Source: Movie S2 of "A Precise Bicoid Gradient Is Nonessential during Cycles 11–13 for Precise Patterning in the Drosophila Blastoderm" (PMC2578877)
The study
The authors hold living Drosophila embryos in a microfluidic device, where liquid flows over them at one temperature or at a different temperature on each half. They film the cytoplasm, the nuclei and the protein Bicoid before cellularization, and examine later patterning.

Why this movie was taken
It is the uniform-temperature condition (23°C) for the nuclear imaging. The embryo expresses His2AvD-GFP (histone-eGFP), which marks nuclei, shown in false-colour blue. The chorion was removed and PBS flowed over the embryo. Single panel, whole embryo lengthwise; the paper does not state the orientation for this movie (anterior is left in its companion movies). Multi-point confocal, ×20 objective; 30 to 34 planes from surface to mid-plane were taken at each time point. The matching figure covers nuclear division cycles 11–13. Images were generally 45 s apart in the main imaging window and 3 to 5 min apart outside it; this file's exact interval is not stated. No clock or scale bar.

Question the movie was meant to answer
How do the nuclei behave over time, and how much do they change position along the embryo, at uniform temperature in the device?

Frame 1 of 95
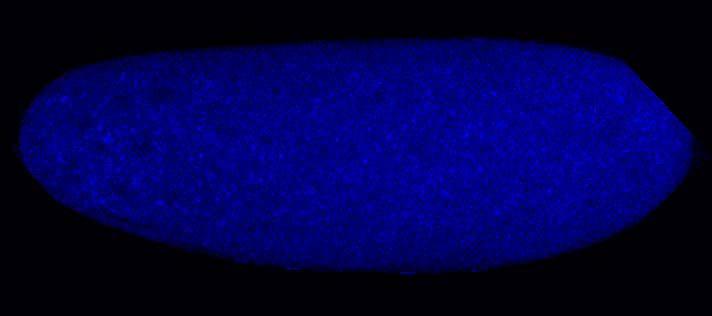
The Drosophila embryo is a syncytium at this stage: its nuclei divide together in one shared cytoplasm, without membranes between them. From other work, the early cycles take place deep in the yolky interior. Microtubule- and actomyosin-driven movements then spread the nuclei along the embryo and out to the cortex, where they arrive around cycle 10 and divide until cellularization in cycle 14. Dividing nuclei are pushed apart by their spindles and carried by cortical flows, yet each must read the Bicoid concentration at its own position. The experiment therefore asks how the nuclei divide and how far they shift along the long axis when the whole embryo is at 23°C, as a reference for embryos with halves at different temperatures.

At present the embryo has no recognizable array of nuclei at its surface. His2AvD-GFP gives a diffuse, grainy signal from end to end, with scattered small specks that are clearest toward the left end, probably because much of the large maternal histone supply is still in the cytoplasm, though yolk autofluorescence may contribute. Two states would look like this. The nuclei may still lie too deep to resolve through light-scattering yolk, or they may be near the surface but in or just out of mitosis, when small compact chromatin has to stand out against bright cytoplasm. Either way the embryo is most likely at or before the start of cycle 10.

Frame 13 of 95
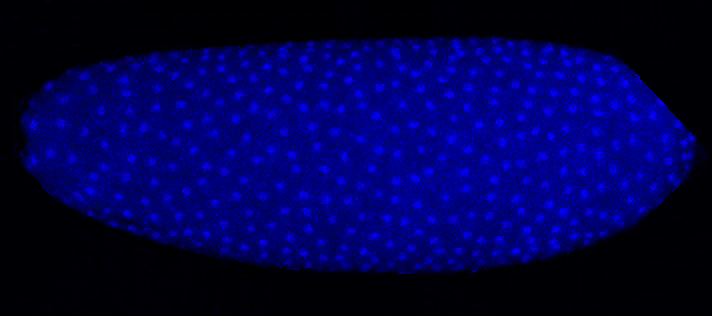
The nuclei have reached the cortex and divided once there, doubling in number. The posterior cytoplasm first pulled back from its envelope by about 3% of embryo length and returned, and a sparse array of nuclei then resolved across the surface and brightened as interphase chromatin took up His2AvD-GFP. They stretched into thin, paired anaphase–telophase figures, and the daughters have since swollen into evenly spaced interphase nuclei. Their density suggests cycle 10 passing into cycle 11.

The division is a mitotic wave: nuclei at both ends were already stretched while the middle still held compact single figures, and the middle then stretched while the ends held separated daughters. Spindles lay along the surface in mixed directions, but the array as a whole moved along the long axis. Just before dividing, nuclei anterior to the middle slid posteriorly by about 2% of embryo length, and their daughters then swept back anteriorly by a similar amount while posterior daughters moved about 1% toward their own pole. In other embryos nuclei likewise shift together along the long axis after metaphase and after anaphase begin (PMC3813724). Spindle elongation and cortical flow could both contribute.

Small, crowded spots at the right tip may be pole buds, making it posterior.

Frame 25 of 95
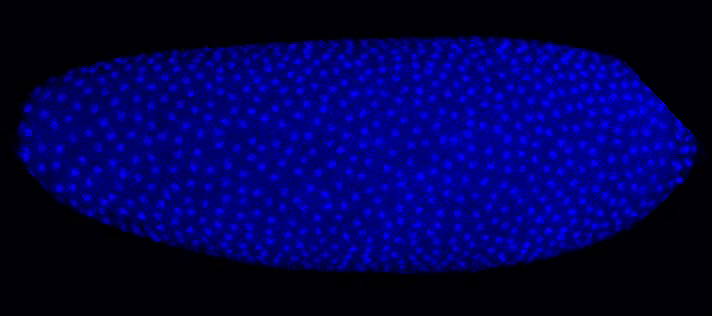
The syncytium has gone through another near-synchronous division, probably cycle 11 into 12. Its nuclei first swelled and brightened in interphase, then shrank to compact spots as chromatin condensed. Both ends then entered anaphase–telophase, showing thin stretched pairs, while the middle still held single compact figures. The middle divided soon after, and daughters along the whole embryo have re-expanded into a roughly doubled, evenly spaced array.

The ends-first order repeats the previous division. In other studies, such waves reflect Cdk1 activity coordinated through the shared cytoplasm; uniform temperature evidently does not abolish the timing offset. The refilling of daughter nuclei with His2AvD-GFP probably marks chromatin decondensation and nuclear re-formation.

The array also breathed along the long axis again. As chromatin condensed, nuclei anterior to the middle moved posteriorly by about 1.5% of embryo length. After the split, daughters there swept anteriorly by about 3%, more than the spacing between them, while posterior daughters moved about 1.5% toward the posterior pole. Both halves have now begun to return toward the middle. The embryo outline stayed put, so the nuclei move within it. The poleward spread follows the division wave and fits daughters pushing the array outward as their number doubles, with cortical flow as another possible cause.

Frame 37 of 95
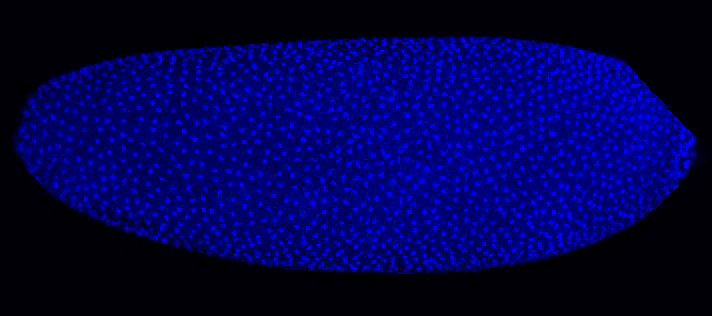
The syncytium has passed through another ends-first nuclear division, probably cycle 12 into 13. Its nuclei swelled and filled with His2AvD-GFP during interphase, then contracted as chromatin condensed, conspicuously early at the left end. Both ends entered anaphase–telophase while the middle still held single compact figures. Now the middle has split into small, closely paired daughters, while daughters at the ends are rounder and more separated. The repeated lag fits mitotic timing spreading through shared cytoplasm, and nuclear density has roughly doubled again.

The crowded nuclei at the right tip stayed large and single while their somatic neighbours divided. This strengthens the case that they are pole cells and that the right is posterior; in other work, pole cells leave the synchronous cycles.

During early interphase the return toward the middle finished: nuclei just anterior to mid-embryo drifted posteriorly by just under 1% of embryo length, while those in the posterior half drifted anteriorly by about half as much. They then nearly held position through condensation. With the split the daughters have started outward again, by about 1% anteriorly in the anterior half within one frame and about half that posteriorly on the other side. The reversal at each division ties the movement to the cell cycle, though this marker cannot show the forces.

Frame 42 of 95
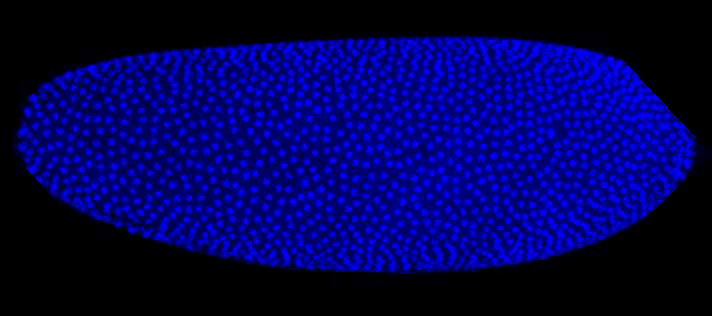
The syncytium has finished its mitosis and entered interphase of what is probably cycle 13, with no further division. Across the embryo, closely paired daughters have separated and rounded up into larger, brighter nuclei in a dense, nearly even array. Most of the re-spacing came first, and the later change was mainly swelling and brightening. The middle, last to divide, has largely caught up with the ends, so the mitotic lag leaves little visible difference in the array.

The nuclei gain His2AvD-GFP, which fits re-formed nuclei importing histone from the shared pool, with new chromatin assembled during S phase. Sister separation is probably driven first by late-spindle elongation, then by repulsion between neighbouring microtubule asters; neither is labelled here.

The presumed pole cells at the posterior tip now stand out less because their somatic neighbours have enlarged, not because they visibly divided. The whole array completed its outward swing and turned: anterior nuclei moved about 1% of embryo length farther toward their pole and posterior ones about half as far toward theirs, and both have since come back toward the middle by about 0.5–0.7%. The swing is smaller than after the previous division.

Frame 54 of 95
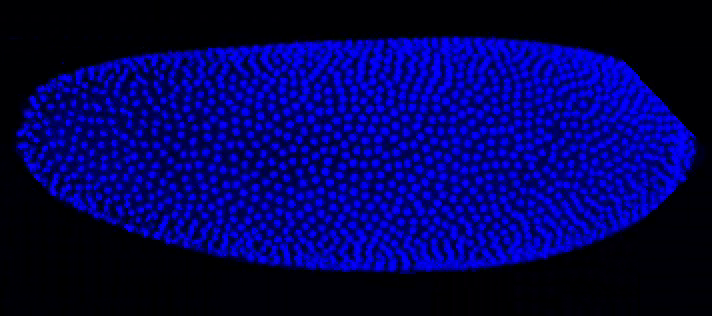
The syncytium has used this interval as a long interphase, probably of cycle 13, and its ends are now starting back toward mitosis. Nuclei kept swelling and the cytoplasm between them darkened, which fits continued His2AvD-GFP uptake; their size then levelled off, while brightness is too near the display's ceiling to show whether uptake stopped. Anterior nuclei have now become smaller and more irregular, and posterior ones less clearly so, while the middle keeps large, round nuclei. Chromatin is therefore probably condensing ends-first again; no separated daughters are evident yet.

This cycle has already spanned more frames than the previous two, if sampling is even. In other work, interphase lengthens as replication slows and Chk1 restrains Cdk1, partly because more nuclei share limited maternal factors.

Through most of this interphase both halves crept toward the middle, by about 0.8% of embryo length in the anterior half and 0.5% in the posterior half. As the ends began to condense, the anterior nuclei reversed and moved about 0.6% back toward their pole, and posterior nuclei shifted slightly toward theirs. Neighbour relations are largely retained, so nuclei probably move with the cortical cytoplasm rather than individually.

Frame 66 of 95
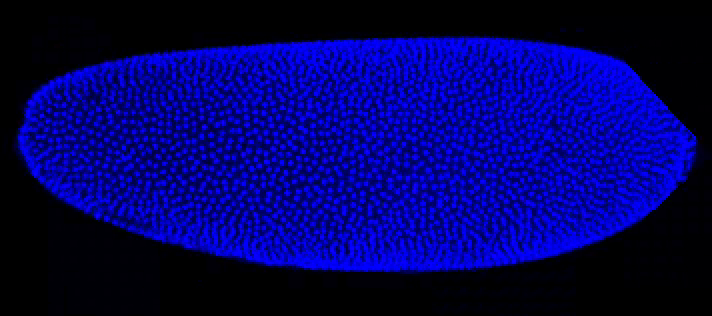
The syncytium has completed its fourth nuclear division since the array appeared, so its nuclei are probably now in interphase of cycle 14. Chromatin condensation spread from the ends through the middle, shrinking round nuclei into compact, angular figures. Both ends split into small daughters while the middle still held single figures; the middle then entered anaphase–telophase and soon caught up. The whole sequence was brief compared with the long interphase before it, as expected if Cdk1 activity rises slowly and then triggers mitosis rapidly through the shared cytoplasm.

Daughters have since separated, rounded and brightened as re-forming nuclei take up His2AvD-GFP. They make a roughly doubled, nearly even array of smaller nuclei, consistent with less cytoplasm per nucleus. Sisters parted in mixed directions. The array held still during condensation, then again swung outward and partly back, but only by about 0.5% of embryo length in the anterior half and less in the posterior half, where it could be followed. The swing is clearly smaller than in earlier divisions, though nuclei cannot be followed through the split itself.

If the count is right, these nuclei should now pause in a long interphase while membranes enclose them; this marker does not show those membranes.

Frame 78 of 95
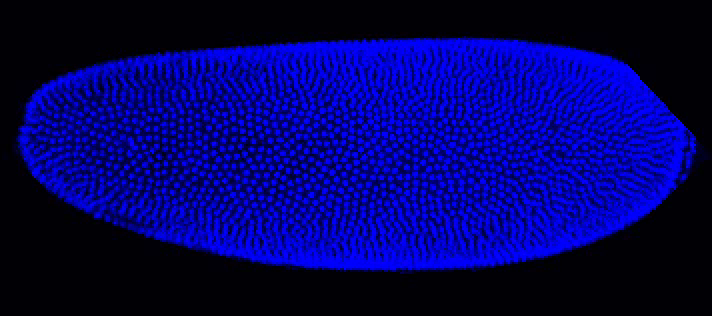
The syncytium is holding in interphase, with no new condensation or division, which supports this being the long pause of cycle 14. Early on, sister nuclei lost their remaining pairing and formed a more regular array. They then became slightly rounder as the cytoplasm between them darkened, consistent with continued His2AvD-GFP import and assembly into chromatin. In other work, Cdc25 loss keeps Cdk1 inhibited now, while zygotic transcription rises and membranes enclose the nuclei.

At the embryo's margins, nuclei look increasingly like short columns, perhaps reflecting the elongation of cycle 14 nuclei, although oblique viewing and merging neighbours could produce the same appearance.

At the posterior tip, a clearer dark gap separates the outer group from the somatic layer, strengthening its identification as pole cells.

The last of the post-mitotic return carried anterior-half nuclei about 0.5% of embryo length toward the middle, less than half the distance between neighbours, and then stopped. A gap near the posterior kept its axial position. A small, bright irregular cluster in the anterior half did not move exactly with its neighbours: it shifted about 1% toward the middle and changed shape. It may be a few nuclei that re-formed abnormally or sank.

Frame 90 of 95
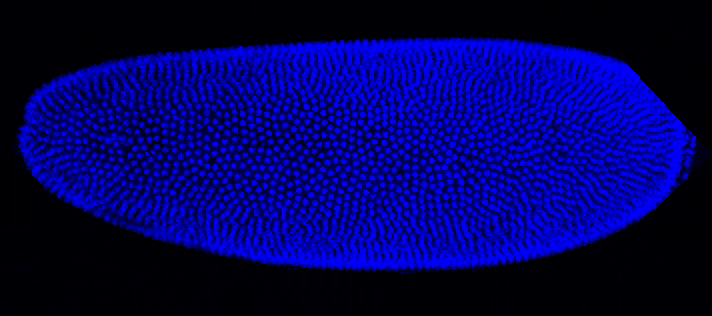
The syncytium is still in the long cycle 14 interphase. No nucleus visibly condenses or divides, whereas the whole of the previous cycle, from one split to the next, took fewer frames than have now passed since the last division (if sampling is even). This favours my cycle count and fits Cdk1 being held off while cellularization proceeds, though furrow membranes remain unseen.

The nuclei keep a regular, closely packed array. At the margins, seen in profile, they persist as short columns, and face-on nuclei have become slightly narrower, by roughly a tenth in area in the anterior half and less toward the posterior. Both fit elongation perpendicular to the surface, which in other work depends on microtubules, but the change is small.

The nuclei stay at their axial addresses, with shifts of no more than about 0.2% of embryo length. The bright irregular cluster in the anterior half breaks up early in the interval. A separate blurred patch then appears nearer the anterior end and travels across the embryo's width by about 5% of embryo length, while the surrounding nuclei stay still and become crisp again behind it. It is therefore probably something lying at another depth, such as yolk-associated chromatin.

Pole cells remain outside the posterior tip and no furrow or tissue folding appears, so gastrulation has not visibly begun.

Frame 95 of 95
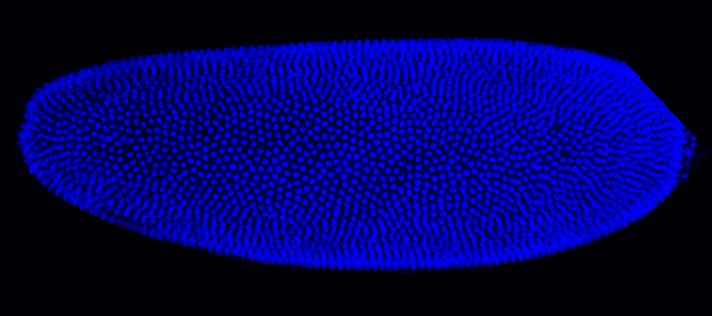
The syncytium ends the movie still in its long interphase, probably cycle 14, with nuclei almost parked. No nucleus condenses or divides, and the close-packed mid-embryo array keeps its spacing. Small differences in nuclear width and brightness are no larger than the variation between neighbouring frames. Nuclei in the posterior half, and the gap among them, edge posteriorly together by about 0.3% of embryo length, mostly at the last frame, while anterior nuclei hardly move. This could be a first slow tissue movement, but it is too small and too late to interpret. The blurred anterior patch is no longer distinct, the pole cells remain clustered outside the posterior tip, and no furrow marks gastrulation. The near stillness fits nuclei anchored to the cortex by microtubules and increasingly confined by cellularization membranes, neither of which is labelled.

Across the movie, nuclei went through four ends-first divisions after the array appeared, and around each the array swung along the long axis. Swings reached 2–3% of embryo length in the first two divisions and fell to about 0.5% by the last. Much of each swing was reversed, but the halves probably ended about 2–3% nearer their poles than they began. At uniform temperature, nuclei therefore leave and largely regain their neighbourhoods each cycle before settling, although Bicoid is not shown here and individual lineages were not tracked through every division.

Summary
The Drosophila embryo is a syncytium whose nuclei share one cytoplasm, so mitotic signals can spread through it while nuclei divide without separating membranes. At frame 1, His2AvD-GFP was diffuse and no nuclear array could be resolved. A sparse array then appeared at the cortex and divided four times: before frame 13, between frames 13 and 25, between 25 and 37, and between 54 and 66. Density doubled each time, which suggests cycle 10 passing into cycle 14. Each time, nuclei swelled as they took up histone, condensed, split and re-formed as a denser array, with both ends ahead of the middle. Around each division the array also swung along the long axis: nuclei spread toward the poles after the split, then returned toward the middle in interphase. Cycles lengthened steadily, with about 11, 16 and 24 frames between mid-embryo splits if sampling is even, as known from slowing replication and Chk1 restraint of Cdk1. From frame 66 to 95 no nucleus visibly divided, and columnar nuclei at the margins fit cycle 14 elongation. Cellularization membranes are unlabelled, and gastrulation did not visibly begin.

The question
The movie largely answers this. It shows repeated near-synchronous divisions over the whole embryo, doubling density (frames 13, 25, 37, 66), then a long pause (66–95). Nuclei are not fixed along the axis. Anterior to the middle they shifted posteriorly by about 1.5–2% of embryo length before the first two splits, then swept anteriorly by 2–3% after them (frames 6–10 and 15–23); posterior nuclei moved outward by about 1–1.5%. The outward swing was about 2% or more at frames 35–39 and about 0.5% at 60–63, each partly reversed in the next interphase. In frames 78–90 shifts were no more than about 0.2%. Neighbours mostly moved together, and the net outward shift over the movie was probably about 2–3% in each half, with little at mid-embryo. In the companion film of an embryo at uniform 23°C, cytoplasmic tracers also moved back and forth by a few percent, far less than under the temperature step. Lineages could not be followed through the splits themselves, absolute speeds need the frame interval, and one embryo gives no variability.

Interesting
1. Mitosis started at both ends and reached the middle last, even at uniform temperature. The poles may activate Cdk1 earlier, perhaps because of local nuclear density or cortical conditions. I am confident of the order, not the cause. A Cdk1 activity sensor, combined with altered nuclear density or Chk1 loss, would test it.

2. The nuclear array breathes along the long axis with every division, and the swings shrink as nuclei become denser. Similar collective movements after metaphase and anaphase onset are known from other embryos (PMC3813724). I am confident of the movement and unsure whether spindles and asters push the array outward or cell-cycle-linked cortical flow carries it. Tracking nuclei alongside yolk particles and myosin, with and without Rho-kinase inhibition, would separate the two.

3. In cycle 14 a gap near the posterior persisted in place, but a bright irregular cluster in the anterior half broke up after about frame 80, and a blurred patch then crossed the anterior region while the nuclei around it stayed still. The gap could mark nuclei lost into the interior after faulty mitosis, and the moving patch could be chromatin or yolk at another depth. I have low confidence, because depth is projected away. The original z-stacks, or a centrosome marker revealing centrosomes without nuclei, would settle it.

